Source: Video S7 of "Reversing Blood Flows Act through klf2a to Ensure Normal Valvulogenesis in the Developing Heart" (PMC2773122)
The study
The authors film the beating heart of living zebrafish embryos at high speed, alter blood flow with temperature, drugs or morpholinos, and test what flow does in valve development.

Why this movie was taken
It compares flow through the atrioventricular (AV) canal at different heart rates. Wild-type hearts, 48 hours postfertilization; temperature was used to change the rate (warmer is faster, cooler is slower; exact temperatures not given). Four greyscale panels, apparently brightfield (216 frames per second in the methods), no fluorescent marker. Left to right: 3.0, 2.4, 1.5 and 1.2 Hz; the paper's control range is about 1.5 to 2 Hz. Opening labels mark ventricle, atrium and AV canal (purple box). The bar below codes AV canal flow: black (+) atrium to ventricle, white (0) none, red (-) ventricle to atrium; a white triangle marks the current time. Each panel has its own clock in ms, from 0 to 609, 827, 1336 and 1677, so playback is scaled differently. Scale not given.

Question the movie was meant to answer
Does the share of the heartbeat with backward flow through the AV canal depend on heart rate, and how?

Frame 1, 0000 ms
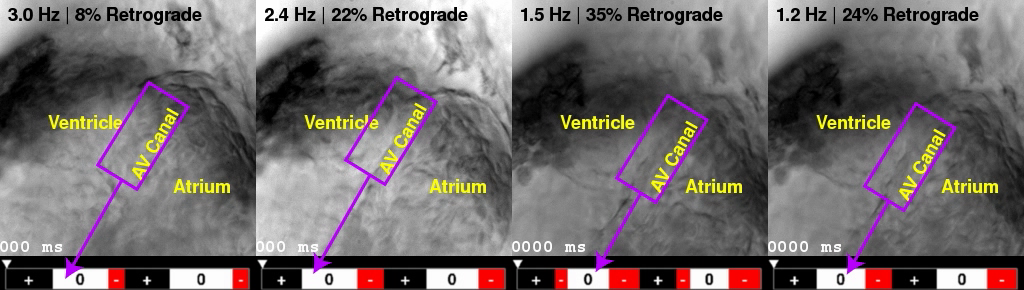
The zebrafish heart at 48 hours is a looped tube with two chambers. The atrium contracts first and pushes blood through the narrow AV canal into the ventricle, which then ejects it toward the outflow tract. From other work, mature valve leaflets are not yet present at this age. The canal has to close by squeezing its muscular wall and thickened lining together, so blood can slip back whenever ventricular pressure exceeds atrial pressure while the canal is open. Endocardial cells lining the canal feel this reversing shear, which is why its duration matters for valve development.

Temperature changes the pacemaker rate, and probably also conduction and the speed of contraction and relaxation. The experiment asks whether this alters the time available for backflow. Each bar covers about two beats, so the panels compare similar phases of the cycle. The authors' scoring is not a simple trend: backflow takes 8, 22, 35 and 24% of the cycle from fastest to slowest. Only the 1.5 Hz heart has two reversals per beat, on either side of the no-flow phase.

At this moment all four hearts are scored as being in forward flow, consistent with atrial emptying into the ventricle. A single unlabelled frame cannot itself show blood direction or wall motion.

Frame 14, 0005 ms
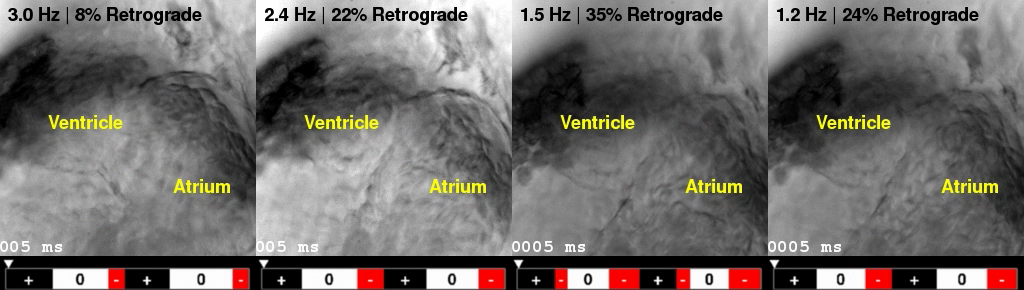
All four hearts are at the start of the phase scored as forward flow, and only the fastest has begun to move. At 3.0 Hz the outer atrial wall near the canal has just started to sink and the lower ventricular wall to bow outward, which fits the first shortening of atrial muscle; the chambers of the other three stay essentially still. Five milliseconds is about one camera exposure, or 1.5% of a beat at 3.0 Hz and 0.6% at 1.2 Hz. Read from the bars, forward flow lasts roughly 120 ms in the fastest heart and 300 ms in the slowest.

With the labels gone, the canal region is visible as the junction where ventricle and atrium meet. In the 1.5 Hz heart a thin dark seam runs from its inner end between the chambers, probably the fold of heart wall at the inner curve of the loop. It was already partly visible, so it is not a new closure. The contrast comes from refraction at cell and tissue edges, and the canal lumen and single blood cells cannot be traced reliably here.

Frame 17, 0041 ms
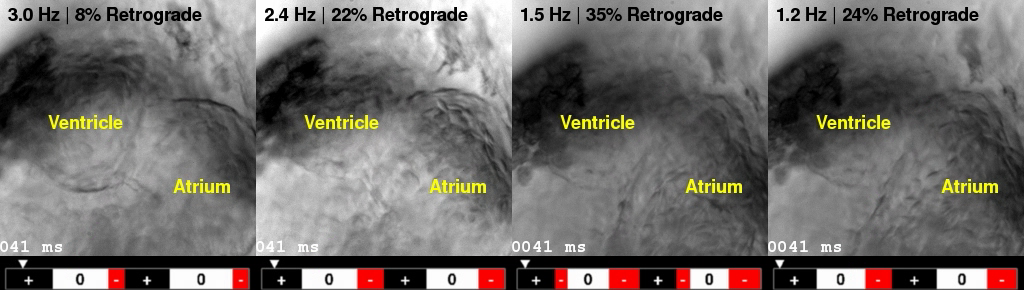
The fastest heart now shows the transfer of blood that its forward-flow score implies. At 3.0 Hz the outer atrial wall near the canal moves steadily inward and flattens, while the ventricle rounds out and its lower wall goes from a slanting line to a smooth, outward-bowed arc. One chamber shrinking as the next swells fits atrial muscle driving blood through an open canal into a relaxed ventricle, though I cannot follow individual blood cells across it.

The other hearts change less. At 2.4 Hz the fold between the chambers breaks up, probably because filling shifts the inner-curve wall or moves it out of focus. At 1.5 Hz the fold bends but stays visible, while the mottled contents beside it, probably blood cells, begin to sweep toward the canal. At 1.2 Hz the walls barely move. The same 36 ms is about 11% of a beat at 3.0 Hz but only 4% at 1.2 Hz, so the slower hearts are earlier in their cycle; warmth probably also speeds contraction itself. All four are still scored as forward, so nothing here tests backflow yet.

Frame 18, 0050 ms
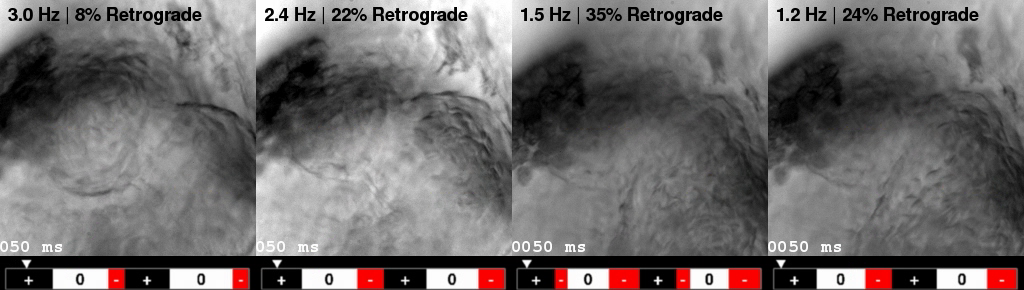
In the 1.5 Hz heart, the contents of the atrium are moving toward the ventricle while the heart wall beside them stays almost still. The fold between the chambers keeps its place, but the curved edges and mottling on its atrial side rearrange within about two exposures and drift together toward the canal. This looks like blood cells being delivered in forward flow rather than a displacement of the whole heart, and it agrees with the score. Single cells still cannot be matched one to one. At 1.2 Hz the atrial contents drift the same way, more slowly, while the chamber walls change little.

At 3.0 Hz, the ventricle keeps its rounded, filled outline as the atrial wall sinks slightly further. At 2.4 Hz, the lower ventricular wall becomes clearer, possibly as filling stretches it into focus. All four remain scored as forward, so backflow is still untested.

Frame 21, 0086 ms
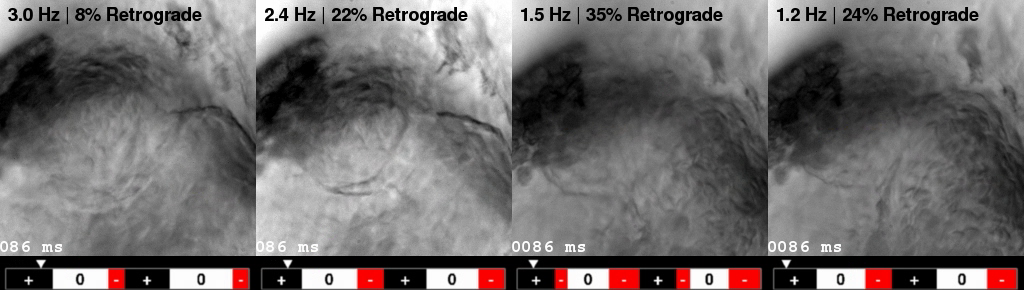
The 2.4 Hz heart now goes through the transfer seen earlier at 3.0 Hz: its atrium empties while its ventricle fills. The outer atrial wall beside the canal drops from an arch to a flatter slope over the whole interval, and the dense, mottled atrial contents, probably packed blood cells, shrink back and thin out. The ventricle gains a rounded lower wall and, by the end, a curved border facing the atrium. Atrial muscle squeezing blood into a relaxed ventricle would explain this pairing, though cells leaving the focal plane could add to the thinning.

At 3.0 Hz the atrial wall reaches its lowest position near 65 to 75 ms and has started to hump up again by 86 ms, some 30 ms before forward flow is scored to stop. The ventricle stays large with its lower wall still bowed outward, so atrial relaxation seems to begin before ventricular shortening. At 1.5 Hz the atrial contents keep rearranging and the fold itself now breaks up, so the atrial squeeze is probably reaching the inner curve. At 1.2 Hz the fold persists while the cells beside it drift toward the canal. All remain scored forward.

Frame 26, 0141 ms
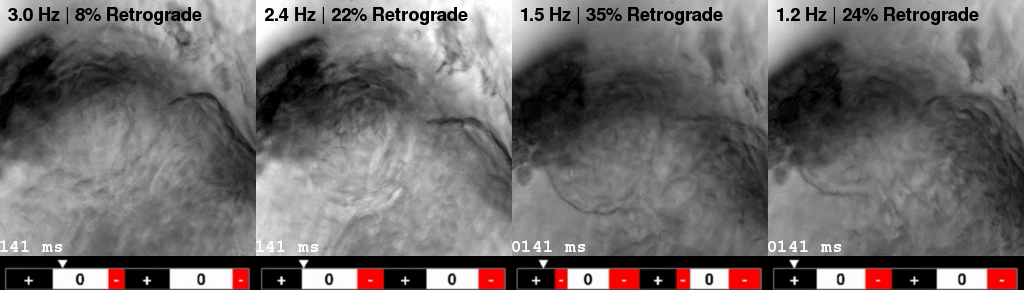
The two faster hearts pass from filling to a closed-canal phase, while the slower two reach the atrial squeeze. At 3.0 Hz, the outer atrial wall beside the canal, already humping up before scored forward flow ends near 117 ms, keeps rising into an arch. The lower ventricular wall now moves inward, so the ventricle is contracting while the atrium relaxes and probably refills from the veins. No reversal is scored at this closure, perhaps because the canal wall tightens promptly. The outflow itself is not in view. The 2.4 Hz heart is just reaching no flow: its atrial wall remains low and its smooth ventricular border fragments.

At 1.5 Hz, the atrium now empties as in the faster hearts: its outer wall flattens and its mottled contents thin, while the lower ventricular wall bows outward. At 1.2 Hz the fold dissolves and cells beside it stream toward the canal, with the ventricle beginning to widen. Both are still scored forward. The same sequence thus runs later at slower rates; backflow has yet to appear.

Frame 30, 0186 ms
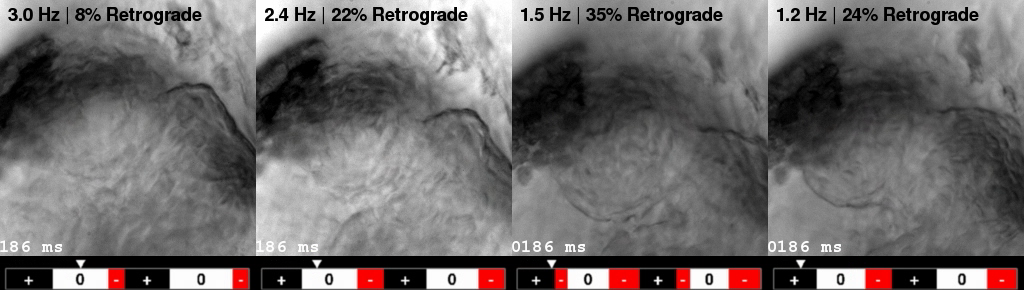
The two faster hearts now contract their ventricles and refill their atria while the canal is scored as shut. At 3.0 Hz the lower ventricular wall moves steadily inward, and at 2.4 Hz it turns from bowing outward to moving inward near 150 ms, so the ventricles are shortening although their outflow cannot be followed. The 2.4 Hz atrium repeats what the 3.0 Hz atrium did earlier: its outer wall, low at the start, rises progressively into an arch. At 3.0 Hz the arch lifts and broadens further and dark material, probably packed blood cells, gathers in the atrium away from the canal. Since the score is no flow, this blood more likely enters from the veins than from the ventricle.

The slower hearts are still filling the ventricle. At 1.5 Hz the atrial wall stays low and the lower ventricular wall bows further outward, near the end of scored forward flow. At 1.2 Hz the atrium now clearly empties: its wall lowers, its dense contents retreat from the canal, and the ventricle rounds out.

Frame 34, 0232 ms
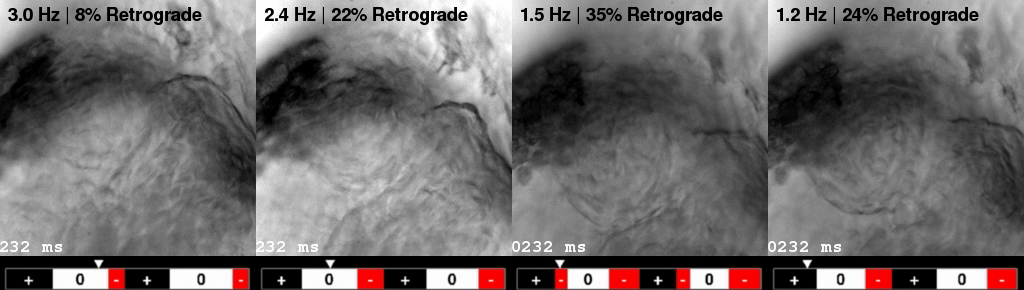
Backward flow is now scored for the first time. In the 1.5 Hz heart, the canal passes directly from forward to reversed flow at about 205 ms, in a phase that occupies about 70 ms on the bar, or 10% of the beat. The atrial wall is still at its lowest and the ventricle still full: its lower wall is bowing slightly further outward rather than moving in, although it loses definition. Shortening may have begun elsewhere in the ventricle, pushing blood both into this wall and back through a canal that has not yet squeezed shut, or the atrium may be relaxing early; neither is resolved, and the reversal itself cannot be traced in the cells.

The two faster hearts, still scored as no flow, keep refilling their atria. Mottled contents, probably blood cells, spread beneath the arched wall, and a slanting border sharpens toward the ventricle, as the atrium expands and the lower ventricular wall continues inward. At 1.2 Hz, the atrial wall flattens further and the ventricle keeps filling, its lower wall bowing outward.

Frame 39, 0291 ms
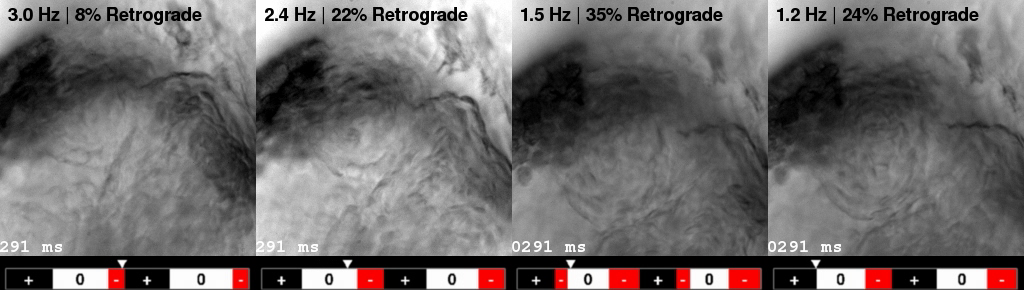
The fastest heart has its first scored backflow, at the opposite end of the closed phase from the early reversal at 1.5 Hz. At 3.0 Hz, no flow gives way to reversal near 258 ms. The lower ventricular wall had stopped moving inward by about 240 ms, so reversal begins with the ventricle at its smallest rather than while it visibly shortens. The atrium is already large, and dense mottled contents, probably blood cells, build up beneath its wall toward the canal. The canal may be relaxing while ventricular pressure still exceeds atrial pressure, but venous filling could add the same cells. Measured on the bar, this reversal takes nearer 13% of the beat than the labelled 8%, still the smallest share.

At 2.4 Hz, with the canal still scored as shut, the atrium broadens and fills with cells while the lower ventricular wall keeps moving inward, consistent with continued ejection. At 1.5 Hz, early backflow ended near 275 ms, the ventricular wall has turned inward, and the atrial wall is just starting to arch. At 1.2 Hz, atrial emptying finishes: the wall stays low and the ventricle stays round, though its lower outline fades.

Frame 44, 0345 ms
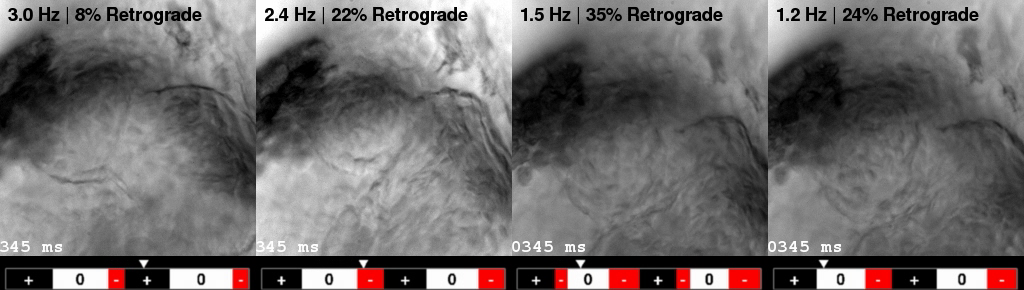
The fastest heart turns from backflow to filling, starting its second beat while the slowest is only now closing its canal. At 3.0 Hz, forward flow is scored from about 299 ms. Atrial contents beside the canal sweep toward the ventricle between about 300 and 325 ms, the border between the chambers bows and breaks up, and the lower ventricular wall starts outward at the same moment. The outer atrial wall drops only from about 320 ms. The dense atrial contents, probably blood cells, then draw back from the ventricle. Ventricular relaxation may therefore start filling before the atrial squeeze adds to it, although an earlier squeeze out of view could also push blood in.

The 2.4 Hz heart enters scored backflow near 327 ms with its atrium still arched and full. Its lower ventricular wall stops moving inward at about the same time, and the drift of atrial contents toward the canal briefly falters, which is weak support for reversal.

At 1.5 Hz, the flat atrial wall rises into an arch during no flow, consistent with venous refilling. The 1.2 Hz heart closes near 296 ms without early reversal, and its atrial wall begins to lift later.

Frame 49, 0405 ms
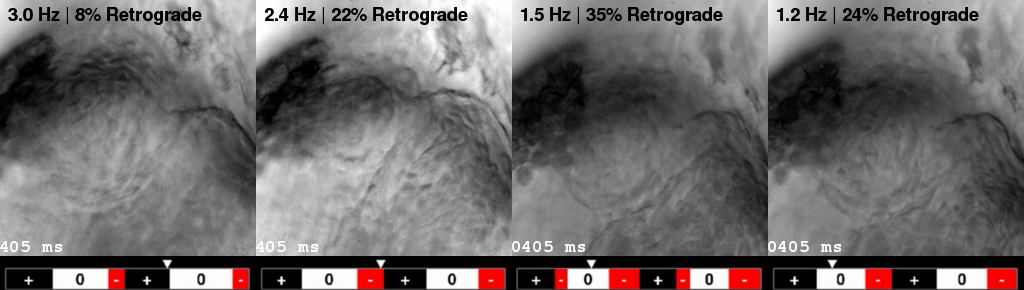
The fastest heart completes its second atrial squeeze, while the 2.4 Hz heart nears the end of its backflow. At 3.0 Hz, most of the atrial wall's fall comes early: by about 380 ms it is low and flat and the dense contents have thinned, as the lower ventricular wall bows outward. The wall then starts to hump up again before scored forward flow ends near 411 ms. Atrial relaxation may therefore begin just before the canal shuts, yet no early reversal is scored; prompt canal closure could explain this.

At 2.4 Hz, the ventricle holds its smallest size through the reversal, its lower wall almost still, while the outer atrial wall stays high and bulges at the canal. The slanting border keeps creeping toward the ventricle and the atrial contents soon drift that way again, so the reversal is not clearly visible in the cells. It lasts about 90 ms and ends near 417 ms.

At 1.5 Hz, the atrium arches and the fold sharpens while the canal is scored shut and the ventricle shortens. At 1.2 Hz, the same refilling is only starting, and the still-rounded ventricle has begun to draw its lower wall inward.

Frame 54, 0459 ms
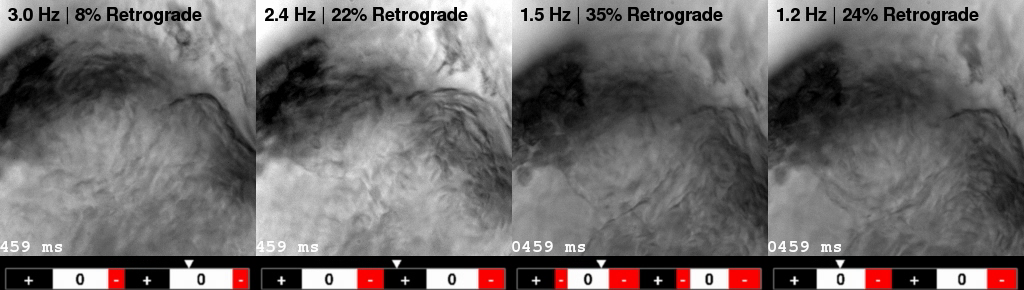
The 2.4 Hz heart turns from backflow to filling, in the order seen at 3.0 Hz. Forward flow is scored from about 417 ms. At once the atrial contents beside the canal sweep toward the ventricle and the lower ventricular wall starts outward; the sharp edge between the chambers then bows and breaks up, and the dense contents, probably blood cells, thin from the ventricular side toward the outer wall. That wall stays arched until the end of the interval, although its bulge at the canal subsides. Filling therefore seems to begin as the ventricle relaxes, before the main fall of the atrial wall. An atrial squeeze starting out of view cannot be excluded.

At 3.0 Hz, scored closure brings back the first beat's sequence: the atrial wall rises into an arch while the lower ventricular wall moves inward, consistent with atrial refilling during ventricular contraction. At 1.5 Hz the arched atrium keeps filling behind a scored-shut canal. At 1.2 Hz the wall now clearly lifts and mottled contents gather beneath it, so the slowest heart has entered the same refilling.

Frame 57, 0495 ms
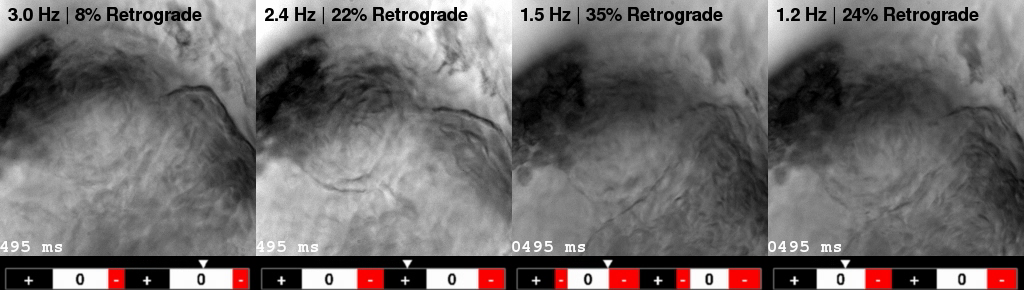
The 2.4 Hz atrium now delivers its main squeeze, about 40 to 80 ms after forward flow was scored to resume. Its outer wall drops from an arch to a straight slope, the dense contents (probably blood cells) thin, and the ventricle rounds out with a newly distinct, bowed lower wall. This matches the phase of the first-beat squeeze and supports filling in two steps: ventricular relaxation first, then atrial contraction. A second line lies beneath the falling wall, perhaps endocardium separated from muscle by cardiac jelly, though a row of cells could look similar.

The other three hearts are scored as closed and keep refilling their atria. At 3.0 Hz the arched wall changes little while mottled contents spread beneath it. At 1.5 Hz the border between chambers grows more continuous roughly 10 ms before the late reversal. At 1.2 Hz a similar slanting border emerges and the rounded ventricular outline fades, consistent with ejection having begun.

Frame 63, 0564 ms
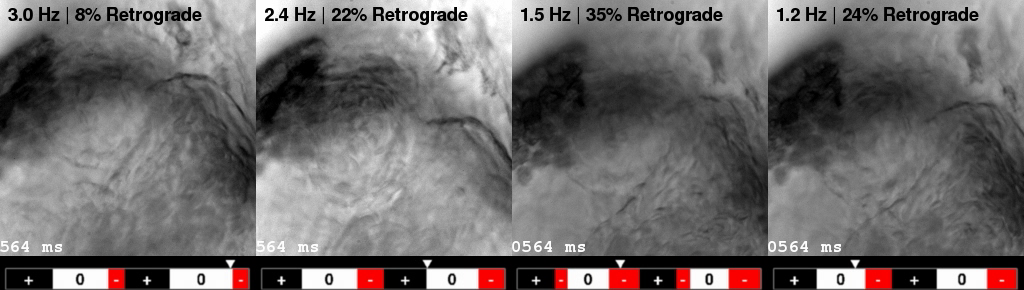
The 1.5 Hz heart now shows backflow in its blood as well as in its score. Late reversal has been scored since about 500 ms, and by about 520 ms nearly all the atrial contents beyond the canal turn round and drift away from it, toward the outer wall. During the closed phase the same contents drifted toward the canal, so venous filling alone does not explain the switch. The lower ventricular wall is still moving inward, which fits a canal reopening before ventricular contraction has ended. The fold itself continues to creep toward the ventricle.

The 2.4 Hz atrium finishes its squeeze and starts to relax just before its canal is scored as shut. Its outer wall is lowest and straightest near 518 to 527 ms, humps up again beside the canal by about 541 to 550 ms and is arching by this frame, while scored forward flow ends near 562 ms. Like the 3.0 Hz heart, it shows no scored early reversal, so early atrial relaxation alone need not cause backflow. A second line stays beside the moving atrial wall, slightly favouring a wall layer over passing cells.

At 3.0 Hz, the border between chambers sharpens about 5 ms before reversal. At 1.2 Hz, the atrium fills further behind a closed canal.

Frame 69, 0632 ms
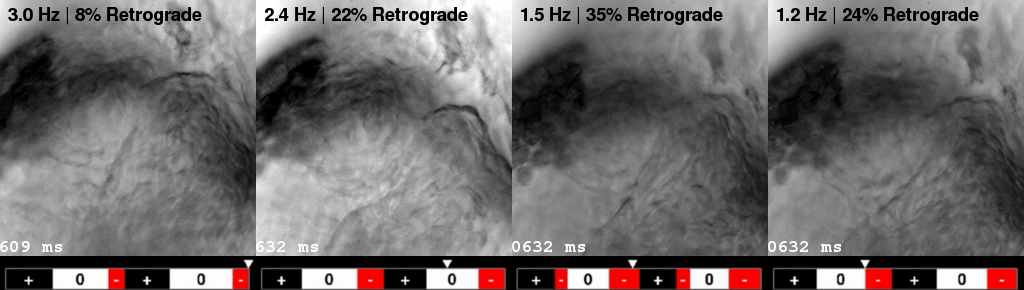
The 1.5 Hz heart completes the visible part of its late backflow while the slowest reaches the brink of its first. At 1.5 Hz the atrial contents keep moving away from the canal until about 610 ms, then stall although reversal is still scored. Over the same period the inward motion of the lower ventricular wall fades, so the backflow probably ends as the ventricle runs out of shortening. At 3.0 and 2.4 Hz, in contrast, that wall had almost stopped when late reversal began. Ventricular contraction is also tied to reversal across the young canal in simulations of earlier zebrafish hearts [PMC3751826].

At 1.2 Hz the canal is still scored as shut, with reversal due within a few milliseconds after about 340 ms of closure. Its atrium is arched and full, and the slanting border toward the ventricle has already become longer and clearer, so that border reflects filling and ventricular shortening rather than backflow.

At 2.4 Hz the atrial wall rises quickly into an arch by about 609 ms, then slows, with the canal scored shut. The line beneath follows it, favouring a wall layer. The 3.0 Hz recording ends at 609 ms during its second reversal and is now frozen.

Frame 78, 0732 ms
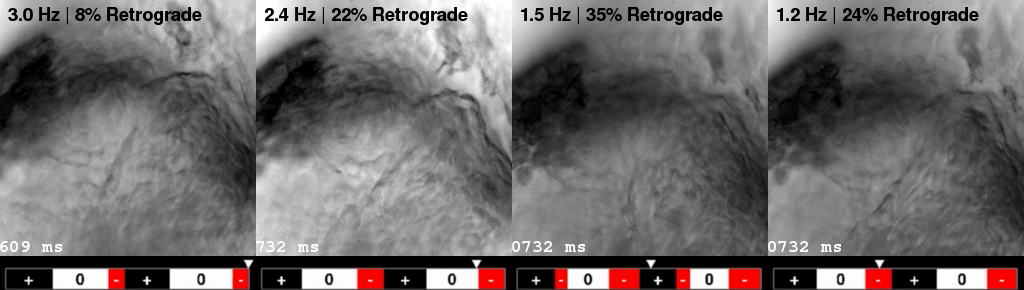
The 1.5 Hz heart becomes the third to begin filling before its atrium visibly squeezes. Late backflow ends and forward flow is scored from about 671 ms. Atrial contents now sweep toward the canal, and the lower ventricular wall starts outward near 690 ms. The fold between the chambers loses its straight line, and by 723 to 732 ms a bowed border replaces it, with the cells beside it regrouping into curved rows. The outer atrial wall stays arched throughout, so ventricular relaxation probably draws blood in first, although squeezing outside the focal plane could contribute.

At 1.2 Hz, late backflow is scored from about 635 ms and can be seen: from about 650 ms most of the atrial contents beyond the canal reverse and drift away from it, as they did at 1.5 Hz, while the lower ventricular wall is still moving slowly inward.

At 2.4 Hz the atrium completes its refilling behind a canal scored as shut. Its border with the ventricle sharpens and mottled contents, probably blood cells, collect along it. The outer wall becomes scalloped and rises slightly by the canal by about 723 ms, roughly 15 ms before reversal is scored, so that bulge need not signal backflow. The 3.0 Hz panel is frozen.

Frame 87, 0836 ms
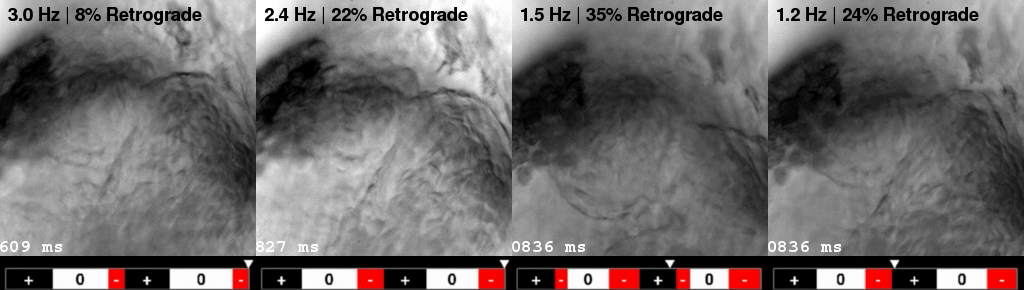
The 1.5 Hz atrium now delivers its main squeeze, the second step of filling after ventricular relaxation. The bowed border and curved rows beside the fold dissolve first. By about 768 ms the dense contents, probably blood cells, have drawn back toward the outer atrial wall, while the lower ventricular wall emerges as a bowed line. The outer wall beside the canal starts to fall near 740 ms and is halfway down by about 790 ms, ending as a straight slope. Its fall thus starts about 70 ms after forward flow was scored to resume and is half complete at 120 ms, against about 40 and 70 ms at 2.4 Hz, so cooling probably stretches the gap between the two steps roughly in proportion to the beat.

At 1.2 Hz, the atrial contents move away from the canal until about 780 ms, then stall and turn slowly toward it as late backflow gives way to scored forward flow near 818 ms. The slanting border shortens slightly while the atrium stays arched and full, and neither chamber wall yet moves clearly.

At 2.4 Hz, the recording ends at 827 ms during the second reversal, with the atrium full and its ventricular border sharp, as in the first beat.

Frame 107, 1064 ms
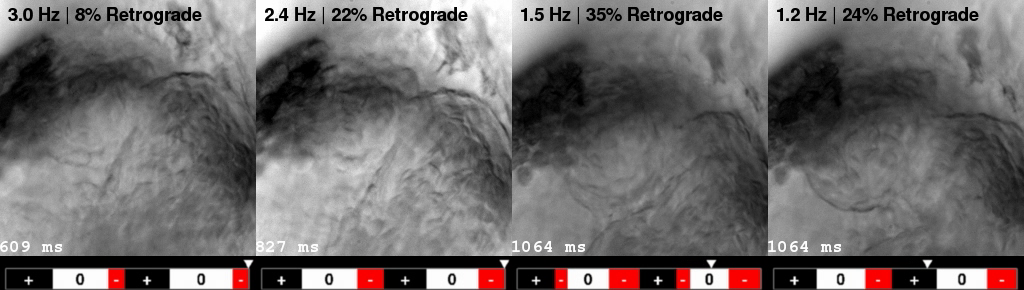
The 1.2 Hz heart becomes the fourth to fill in two steps, with the longest gap between them. Forward flow was scored from about 818 ms, but blood drifts only slowly toward the canal at first. From about 910 ms the lower ventricular wall starts outward and the drift quickens; by 914 to 950 ms the slanting border between the chambers steepens and bows, with curved rows of cells, probably blood, beside it, while the outer atrial wall stays arched. That wall then starts to fall near 970 ms and is half down by about 1040 ms as the ventricle rounds out. Its fall starts about 150 ms after forward flow resumed, against about 70 ms at 1.5 Hz, so the delay keeps growing with cooling. What drives the first slow drift is unclear, since neither visible wall moves then.

At 1.5 Hz, early reversal is scored again from about 875 to 948 ms. The lower ventricular wall keeps bowing outward until about 920 ms and the atrial wall beside the canal turns upward only near 940 ms, so neither chamber clearly leads and the cause stays open. The other two panels are frozen.

